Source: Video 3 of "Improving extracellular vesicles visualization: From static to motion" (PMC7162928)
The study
The authors work on protocols to isolate, label and image extracellular vesicles (EVs). EVs collected from the medium of one human non-small cell lung cancer line (CRL-5908) are dyed and given to another (CRL-2868).

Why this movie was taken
It is one of the live time-lapse recordings of unfixed CRL-2868 cells given 20 µg/ml of dyed EVs, added about 5 h before imaging. Green: PKH67, a lipophilic membrane dye used to label the EVs. Blue: SiR-actin, which marks the actin cytoskeleton. Hoechst was also used for nuclei, but its display colour is not stated. Single panel, spinning disk confocal, 60× water objective, shown as maximum intensity projections (20 planes, 1 µm apart). Locations were revisited every 5 min; the movie was exported at 2 frames/s, then edited to focus on a field and time frame of interest, so the file contains many repeated frames and real time per file frame is unsure. Yellow arrows are the authors' annotations. No clock or scale bar is visible in the frames supplied.

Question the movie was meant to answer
How do the labelled EVs and the actin structures of living cells behave over time, and do they interact?

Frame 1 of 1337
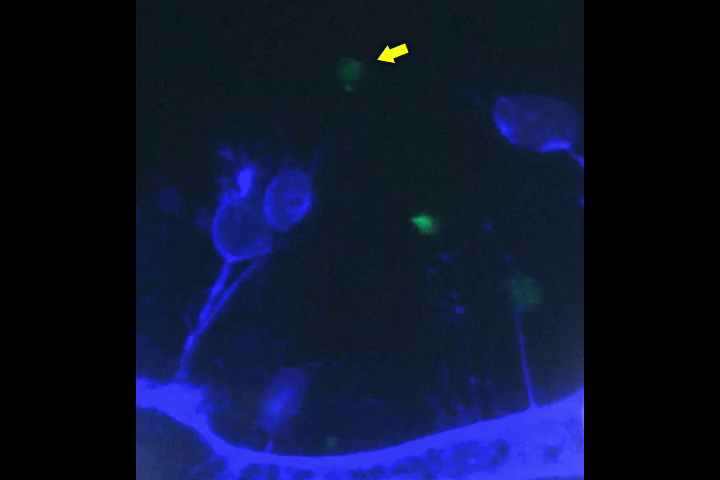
The recipient here is a CRL-2868 lung cancer cell, whose actin cortex shapes its edge and supports extensions into the space where EVs from the other line have settled or drift. Cells generally take up EVs by endocytosis, and in other cell types filopodia can capture vesicles and carry them toward the cell body, so the movie asks whether actin structures and PKH67-labelled material meet and move together.

About five hours after EV addition, the cell already has a thick actin band along a smooth, concave border, probably under contractile tension between adhesion sites. Thin actin-containing stalks reach outward from it. One pair leads to rounded bodies with an actin-rich rim and a dimmer interior, resembling large blebs or vesicles still tethered to the cell; fragments of a dying cell are an alternative, and migrasomes only if the bodies are no more than about 3 µm across (PMC9817827). A single frame cannot tell growing protrusions from retraction fibres left by a withdrawing edge.

Most PKH67 signal lies outside the cell: two patches are free of obvious actin, including the one the authors mark, while another overlaps the outer part of a long stalk, with a faint dot of actin just beyond it. These patches are too large for single EVs, so they are probably clusters, dye aggregates or labelled membrane. In a projection, overlap with the stalk does not prove contact.

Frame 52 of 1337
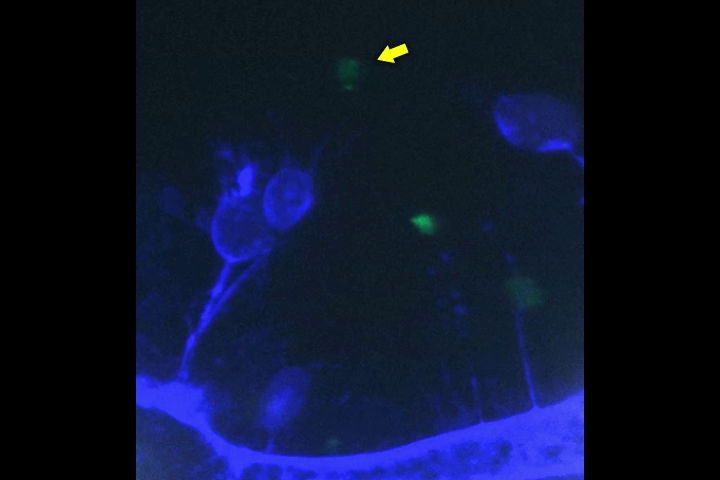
The cell edge stays almost in place but is now joined to the space outside by a clearer second tether, a short actin thread beside the long stalk. At first only a spot and a haze marked this place. The thread then sharpened between the spot and the cortex and has persisted. Its outer end barely moved, which argues against tip-driven filopodial growth; more probably an anchored fibre gained actin or was pulled taut. The cortex peaks slightly at the base of both threads, as expected for membrane held under tension by retraction fibres. The actin puncta scattered further out may be remnants of similar fibres.

The PKH67 patches stay put, including the one that overlaps the outer part of the long stalk, with no visible transport toward the cell, so they are probably attached to the substrate or matrix.

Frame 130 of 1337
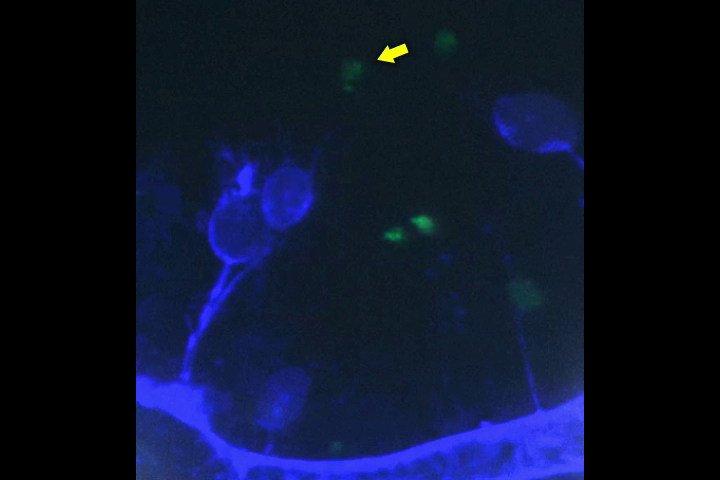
The recipient cell has now lost its short second tether. The thread's outer end first swung sideways toward the long stalk, then the thread shortened toward the cortex, and only a small actin knob remains at its base, while the long stalk nearby persists. The swing suggests that the fibre detached at its outer end before it recoiled or its actin disassembled. Either way, its anchorage was not as lasting as I suggested. No PKH67 signal travelled inward with it, so this retraction gives no evidence of EV capture.

The labelled material outside the cell is also less static than it seemed. A second PKH67 patch arrives beside the brightest one as loose lobes, lengthens at the next visit and then settles into one compact patch; later a fainter one appears near the marked patch. The bright patch did not shrink noticeably, so delivery of clusters from the medium is more likely than splitting, although their paths are unseen between 5 min visits. Neither newcomer meets visible actin, and the older patches remain nearly in place, which favours settling or drift over transport by the cell.

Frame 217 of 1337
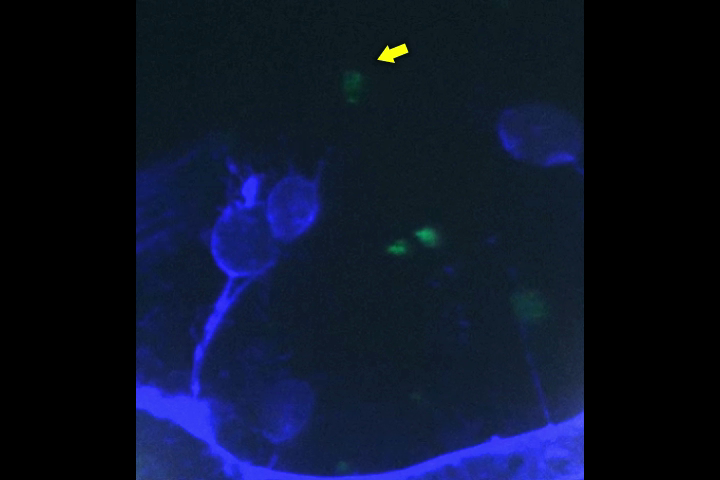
The two strands of the branched stalk now run together over more of their length: the fork has moved toward the larger round body and the open gap has shortened. Adhesion between the membranes or cross-linking of their actin could zip them together, though slack or twisting would also fit. The shared shaft bows slightly more, arguing against a uniformly taut tether. Both bodies keep their actin rims, while the lower one has lost its brighter internal patch, perhaps through actin disassembly or a shift out of the imaged volume.

Beside these bodies, parallel actin fibres have emerged from a haze, probably stress fibres of a neighbouring cell spreading in or coming into focus.

The isolated PKH67 patch beyond the marked one has gone, and a fainter one appears late near the cortex. Material therefore probably comes and goes by drift. The bright pair keeps its spacing and shifts together with the cell and tethered bodies, consistent with field drift, so there is still no sign of actin-driven EV transport.

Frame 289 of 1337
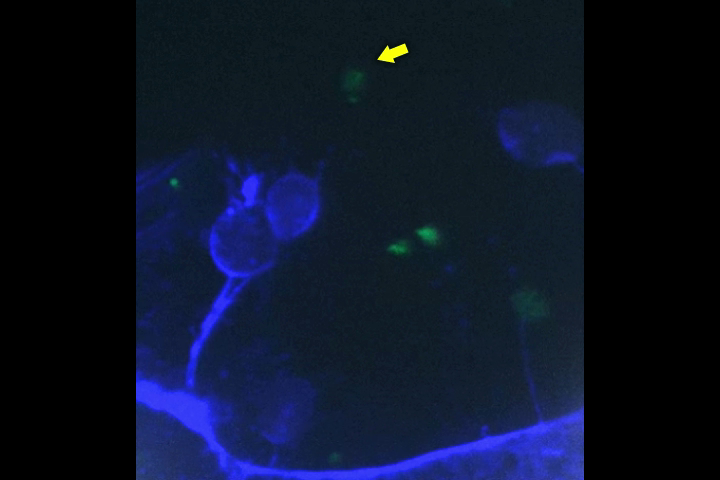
The recipient cell's border is shifting sideways relative to what lies outside it. The feet of the branched stalk and the long tether, and the knob left by the lost thread, have all moved the same way along it, while the tethered bodies and bright PKH67 pair barely moved. This is therefore not field drift; the cell edge probably translated or its cortex flowed, carrying the fibres' roots along. The tether now curves, as expected if its outer end stayed anchored. The stalk's actin stops just short of the cortex, perhaps at a thin neck or an early break.

The faint PKH67 patch beside the cortex moved similarly, a first hint of coupling to the cell, though a floating patch could do this by chance. Separately, a compact PKH67 spot appears among the neighbour's actin fibres, is missing at the next visit, and then a similar spot lies farther forward between the same fibres. It could be one cluster on or in that cell that moved forward and briefly left the imaged volume, or two separate arrivals; the projection cannot show whether either is inside.

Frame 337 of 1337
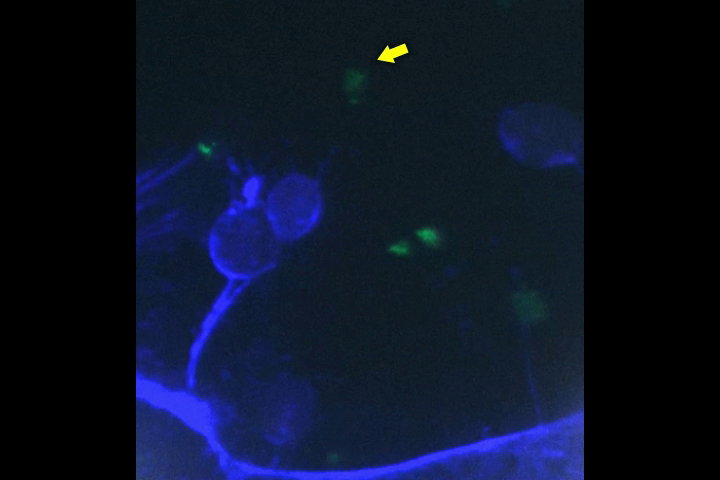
The neighbouring cell now presents its actin as sharper, straighter bundles, and the uppermost ends at an irregular PKH67 cluster with a tiny satellite. This is the closest association of labelled material with actin so far. The bundle may be a filopodium, retraction fibre or stress fibre reaching the cell margin; because a faint edge already extended nearby, its sharpening could reflect actin bundling, tension or a focus shift rather than growth.

The compact spot among these fibres has gone, and the cluster at the bundle's tip lies ahead of it. If this is the same material, it has now moved outward twice, opposite to filopodial capture followed by inward transport. Equally, one cluster could have left and another landed; the path is unseen, and projection cannot prove contact. Once at the tip, the cluster nearly holds its position over two visits while changing shape.

The recipient's border has stopped shifting sideways, with the stalk and tether feet nearly fixed. The bright PKH67 pair also stays put, probably anchored independently of this activity.

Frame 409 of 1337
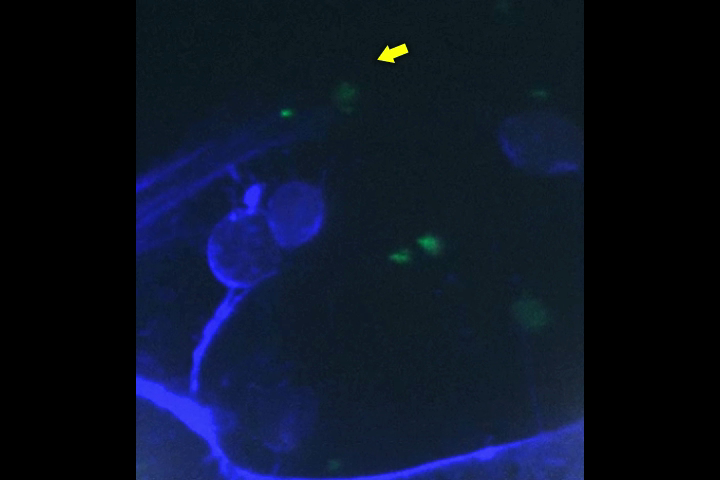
The neighbouring cell is pushing forward into the gap. Its actin bundles now run within a faint, broad sheet that reaches past the tethered bodies toward the marked PKH67 patch, and it has probably spread by actin assembly at its margin, though some of the sheet may have come into focus. Its lower bundle now meets the small actin spur above those bodies, at least in projection, which could mark a new adhesion.

The PKH67 cluster at the bundle tip becomes a compact spot, edges forward, slips back at the next visit, and then a spot lies much farther out along the sheet's upper margin, where it stays for two visits. If it is one cluster, its long forward step was about twice the margin's advance in the same interval, so passive carriage by the spreading edge is not enough; transport along the cytoskeleton, or a new arrival, would fit better. It also remains behind the leading edge. The marked patch has edged toward the sheet beyond the small shift shared by everything, hinting at coupling without proving contact.

The recipient's long tether has nearly lost its actin signal, through disassembly, thinning or defocus, while the patch near its outer end remains. That patch therefore probably does not depend on the tether's actin.

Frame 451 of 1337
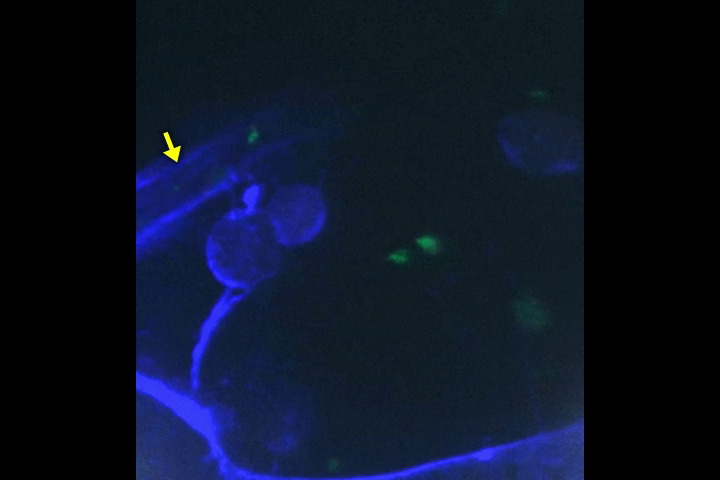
The neighbouring cell now shows the clearest sign yet of inward movement of PKH67-labelled material over its actin-rich sheet. The marked patch has gone from beyond the sheet's margin. A fainter, diffuse patch appears over the sheet, then another farther back, beside the spur where the lower bundle ends. If these are one cluster, it moved toward the cell in two steps, the first much longer. The compact spot also steps inward and becomes irregular, so the outward movement I suggested has stopped or reversed. The stationary bright PKH67 pair rules out field drift.

Actin retrograde flow could carry surface-bound clusters this way; transport after endocytosis, membrane retraction or separate arrivals remain possible. A tiny spot appearing between the bundles could be a fragment or a newcomer, and the projection cannot establish uptake.

The lower bundle has thickened toward the spur, probably through actin cross-linking or tension, while faint actin still extends beyond it, so the sheet has not collapsed.

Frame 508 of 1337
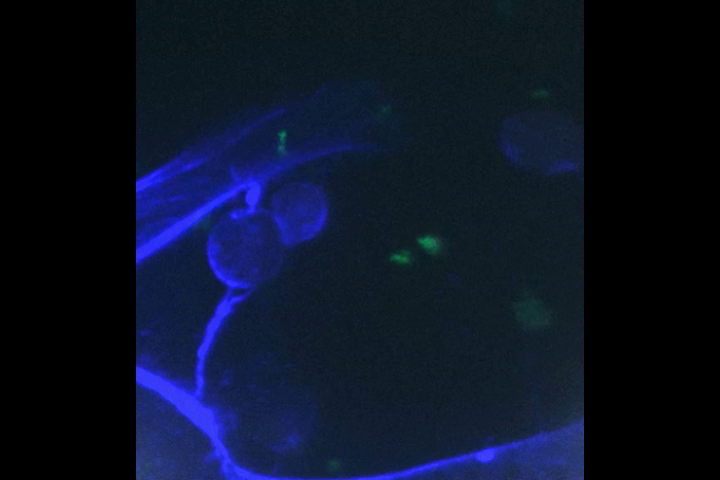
The neighbouring cell is extending its sheet farther past the tethered bodies while reinforcing the actin behind it. Its lower bundle brightens and now meets the actin spur at its tip, and a clearer arc of actin continues along the sheet's lower edge. Actin assembly at the front with bundling behind would explain this, and the spur may be a point of adhesion that bears tension, although a focus shift could add to the sharpening.

The PKH67-labelled material does not move one way. The diffuse patch beside the spur probably steps farther back, crossing the lower bundle to lie between it and the larger body, which fits continued inward transport. A compact spot first brightens between the bundles, then vanishes as an elongated cluster appears farther out; their identities cannot be linked across visits. A faint patch near the advancing margin lies farther out than before. My inward-transport reading therefore holds at most for the diffuse patch, while the bright pair remains anchored.

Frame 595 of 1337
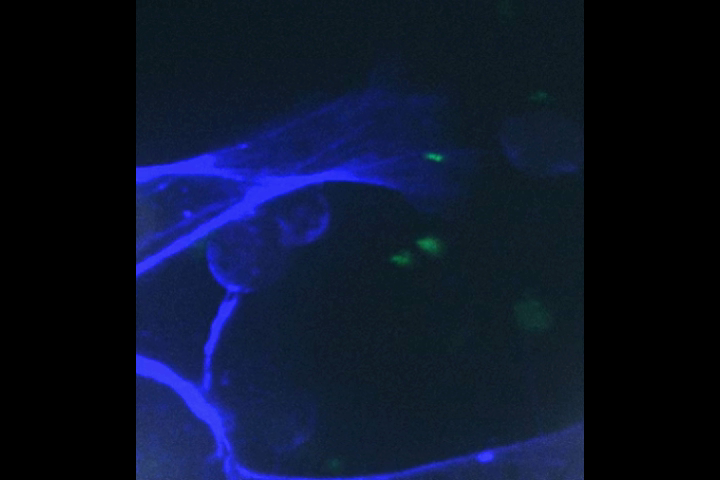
The neighbouring cell is turning its spreading sheet into a broad, tension-bearing protrusion. Its two bundles now converge into one thick actin cable, which continues as a smooth concave arc along the lower margin, while fine fibres fan into a sheet that has advanced farther into the gap. Actin assembly at the front, with myosin-driven bundling behind, would probably produce this. The cable has absorbed or covered the spur above the tethered bodies. Those bodies keep parts of their rims but have dimmed as the cable brightened, so they are probably losing cortical actin or shifting out of the imaged volume. The stalk's fork has narrowed further.

One compact PKH67 spot is seen over the sheet at each visit, but in very different places: near the front, then far back on the cable beside the spur, then mid-sheet, then at the front again, where it becomes two-lobed. If the last positions belong to one cluster, it moved forward several times farther than the margin did, so neither retrograde flow nor the advancing membrane explains it, and motor-driven transport of an endosome is more likely. Separate clusters landing and leaving remain possible. The diffuse patch beside the larger body stays put, so any inward transport of it has stalled. A large diffuse patch near the bright pair is present at one visit only, as drifting material would be; the pair remains anchored.

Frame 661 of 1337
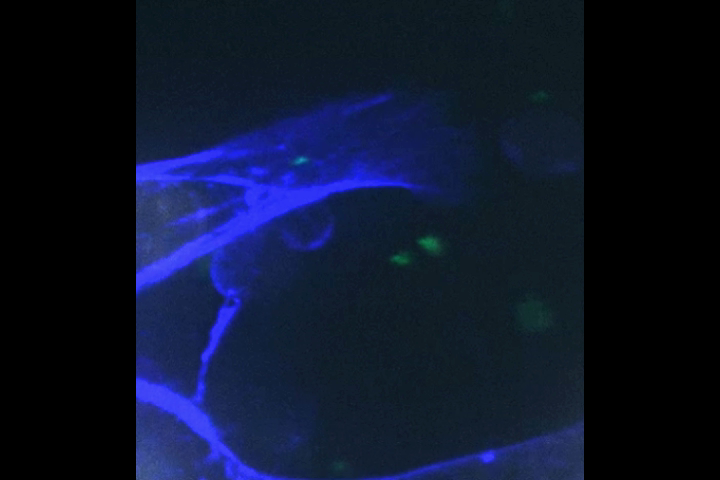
The neighbouring cell is now bringing its nucleus into the base of the protrusion: a broad, rounded glow that is not actin enters between the two bundles and advances at each visit, and it is probably the Hoechst-stained nucleus, slightly out of focus. The sheet's actin is reorganizing ahead of it: a straight bundle sharpens along the upper margin and the lower cable brightens farther forward, probably through bundling under tension.

A compact PKH67 spot steps back from the sheet's front, edges outward again toward the upper margin, then appears far back behind the sheet, overlapping actin and small actin puncta in projection. If it is one cluster, surface transport by retrograde flow or motor-driven movement after endocytosis could explain the long inward step, but the outward step between favours motors that can reverse; the abrupt final step also allows a new arrival. The bright pair stays fixed, so field drift is not responsible.

The recipient's cortex is withdrawing from the gap and becoming less sharply bent. The stalk's foot follows it while the stalk becomes straighter, slightly longer and more beaded, consistent with stretching of a tether held at its far end.

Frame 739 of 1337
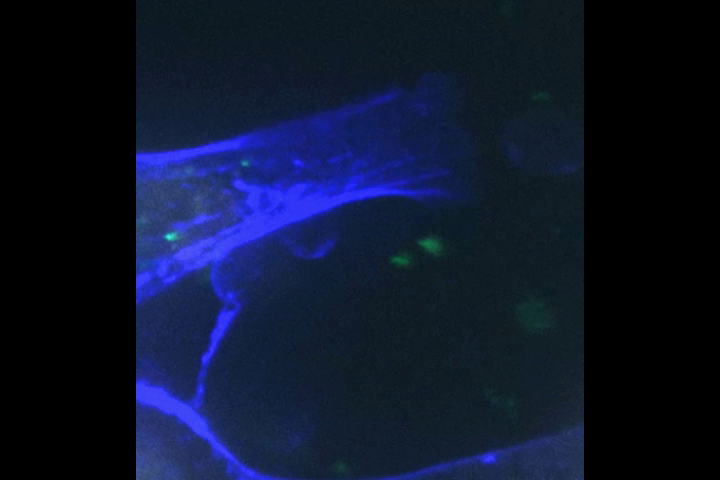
The neighbouring cell brings its nucleus and thicker body farther forward behind the spreading sheet. The rounded Hoechst-like glow fills more of the space between the two margins, the base widens, and the lower cable splits into several strands there. The inner bundle that bridged the margins over this region breaks away from the upper one and shortens in steps to a stub on the cable, as a severed or released fibre under tension would, though disassembly also fits. At the front, fine actin spikes extend past the cable's end and a rounded lobe bulges from the upper corner, so protrusion continues.

The compact PKH67 spot is first found far back against the upper bundle beside the nucleus, then much farther forward, ahead of the nucleus, and it edges slightly forward again. If it is the same cluster, the long inward step has largely been reversed, which weakens simple retrograde carriage and suits a cargo whose motors switch direction, as late endosomes and lysosomes commonly do in cultured cells (PMC4071412). A brighter spot then appears abruptly over the cell body. It is probably an endosome carried in with the body or entering the imaged volume, but a surface cluster remains possible. The bright pair and the recipient's cortex barely move.

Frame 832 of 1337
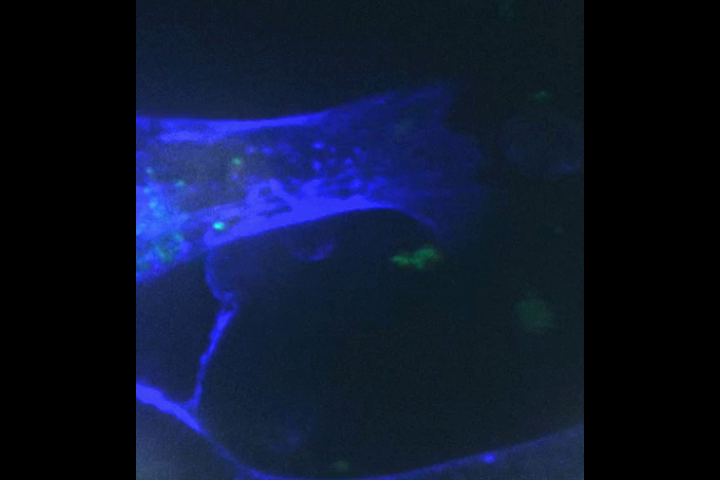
The neighbouring cell has brought its body forward behind the protrusion, and with it the densest PKH67 signal so far. The nucleus leads, and many small spots crowd the cytoplasm behind it among actin-positive puncta, as expected for EV material stored in endosomes and lysosomes near the nucleus, although the projection cannot exclude clusters on the surface. The overlap could reflect actin around endosomes or SiR dye trapped in lysosomes.

Over several visits a compact spot ahead of the nucleus edges forward among the actin puncta; at the last visit the spot near the upper margin lies farther back, while one near the lower cable appears brighter and farther forward. If these are the same spots, movement is bidirectional, which suits microtubule-based endosome transport better than retrograde flow alone, though the forward drift partly follows the advancing body.

The sheet's upper margin has swung outward, and its fine front spikes have given way to a broad, lobed edge, probably lamellipodial. Its lower corner curves toward the bright PKH67 pair, which held still until the last visit and then became one elongated cluster. The pair is therefore not firmly anchored as I thought; the advancing membrane may have pushed or pulled it, but contact is unproven.

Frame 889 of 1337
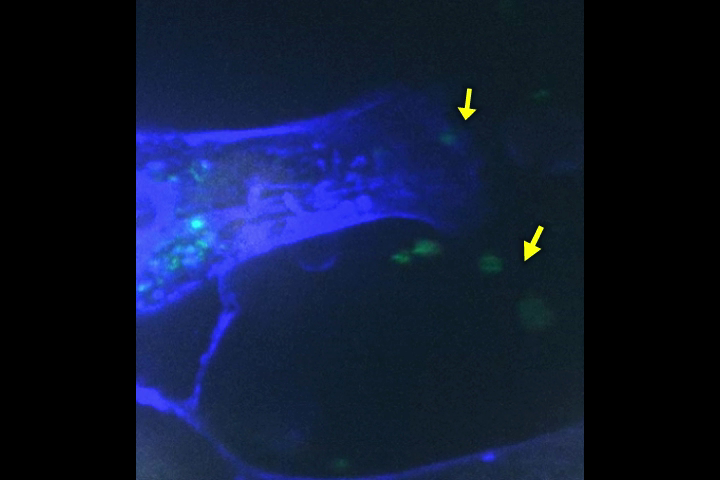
The neighbouring cell keeps bringing its body forward, and its crowded PKH67 spots move with the rear, which widens against the upper end of the stalk. This shared movement supports cargo held in or on the body. The spots surround and overlap actin-positive puncta directly behind the nucleus, which advances ahead of them; a large, smooth actin-rich mass now follows them into view. One short PKH67 thread appears over the nuclear region, and at the next visit a curved, partly ring-like structure lies at its rear, near the upper margin. These could be tubular endosomes or labelled endosome membrane, although movement during the z-stack would also draw out a spot.

At that same visit, two marked PKH67 patches appear abruptly: one overlaps the sheet's leading lobe, the other lies outside it. They have probably just drifted in, and only the first is positioned for possible capture. The sheet's upper corner has weakened and pulled back, so protrusion there has paused.

The outside pair again shows two lobes, but the brighter member still lies closer to its partner than before, while the sheet's lower corner comes up against it or overlaps it. This keeps a mechanical push by the membrane plausible.

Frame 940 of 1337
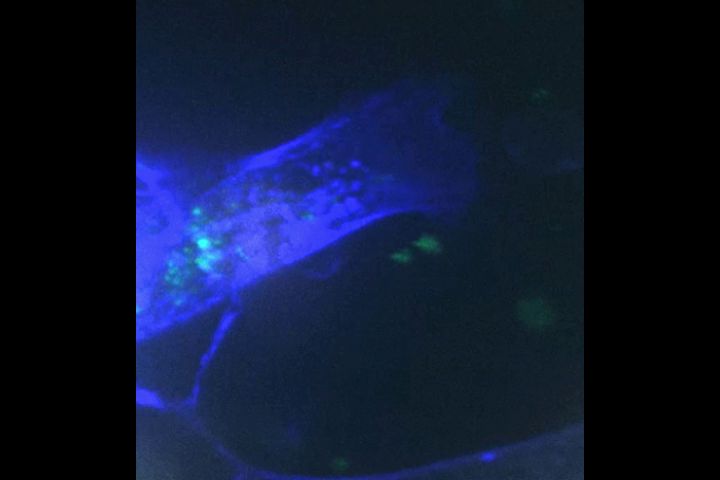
The neighbouring cell is turning as its body fills the protrusion behind the sheet, and its nucleus moves farthest forward yet. Its upper margin slants inward toward the rear while its lower margin bulges over the top of the stalk, consistent with actomyosin contraction on one side and cytoplasm moving to the other. The sheet's upper corner has fanned out again and its lower corner has drawn back from the bright PKH67 pair, so protrusion is shifting between corners. As the corner withdraws, the pair regains its earlier spacing, a reversible shift that fits a brief push against an elastic attachment, though contact is unproven.

The crowded PKH67 spots remain packed behind the nucleus but rearrange among themselves: the brightest lies low in the group, then higher at the last visit. Such reshuffling suits endosome traffic, though body movement contributes. The ring-like structure is gone.

First, the two marked patches are replaced by two fainter ones lying side by side well inside the sheet, again marked by the authors. If they are the same material, both moved inward within one visit, as retrograde flow or uptake could do; the outside patch would have had to cross the margin, so a new arrival is equally possible. They then vanish, a faint patch lies deeper in the sheet, and a small spot over the lower cable persists; any of these could be their remains, but capture is unproven.

The recipient's cortex dims around the stalk's foot, through actin loss or defocus.

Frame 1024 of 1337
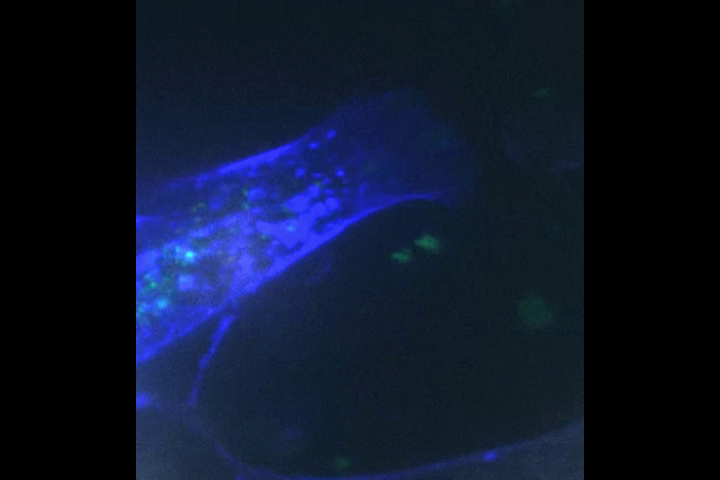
The neighbouring cell stops bringing its body forward and draws its contents back behind a front that largely stays in place. The nucleus, which had reached its farthest point, reverses, and the actin-positive puncta, the large blobs behind the sheet and the PKH67 spots shift rearward with it, while the outside pair stays fixed, so field drift is ruled out. The upper corner withdraws and rounds off while the lower cable still reaches forward. Contraction pulling the body toward rear adhesions would explain this; the bright rear mass has left the view and the trunk is now straighter.

The crowded PKH67 spots loosen into a longer, more scattered group, some fainter ones lying toward the upper margin. Endosomes redistributing in a stretching cell would fit, though change in depth could contribute. The spot over the lower cable appears as a short streak, then a compact spot, moving back with nearby actin. This shared movement supports attachment to the cell or uptake, but cannot distinguish them. A bright patch in the open gap is present at one visit only, as drifting material would be.

The stalk persists, while the nearby tethered body fades further.

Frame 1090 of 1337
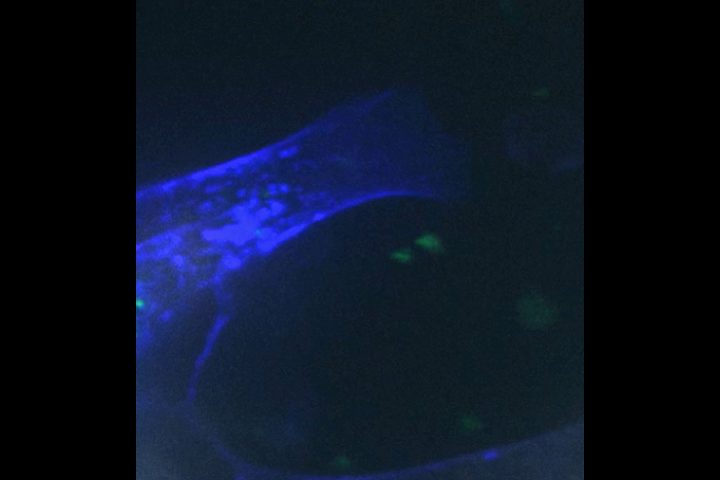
The neighbouring cell keeps pulling its body rearward while its front stays spread, so the protrusion is being emptied and stretched rather than collapsed. The large actin-positive blob retains much of its shape as it shifts back at each visit with the surrounding puncta and the nucleus behind it, which suggests bulk movement, probably driven by actomyosin contraction. The trunk narrows between straighter margins, and a fine actin line now reaches the upper corner, as expected under tension.

The crowded PKH67 spots move out of view with the body, leaving first a few bright ones, then one at the edge of view, so this loss is not evidence of degradation. A faint spot over the blob may be the one that earlier moved back with actin, though it is not clear at every visit.

As the lower margin withdraws, a dim neck appears between it and the stalk. The cell is probably drawing out an adherent membrane, although a tethered body previously hidden beneath it could also be emerging. The outside pair stays fixed; a new patch near the recipient's cortex probably drifted in.

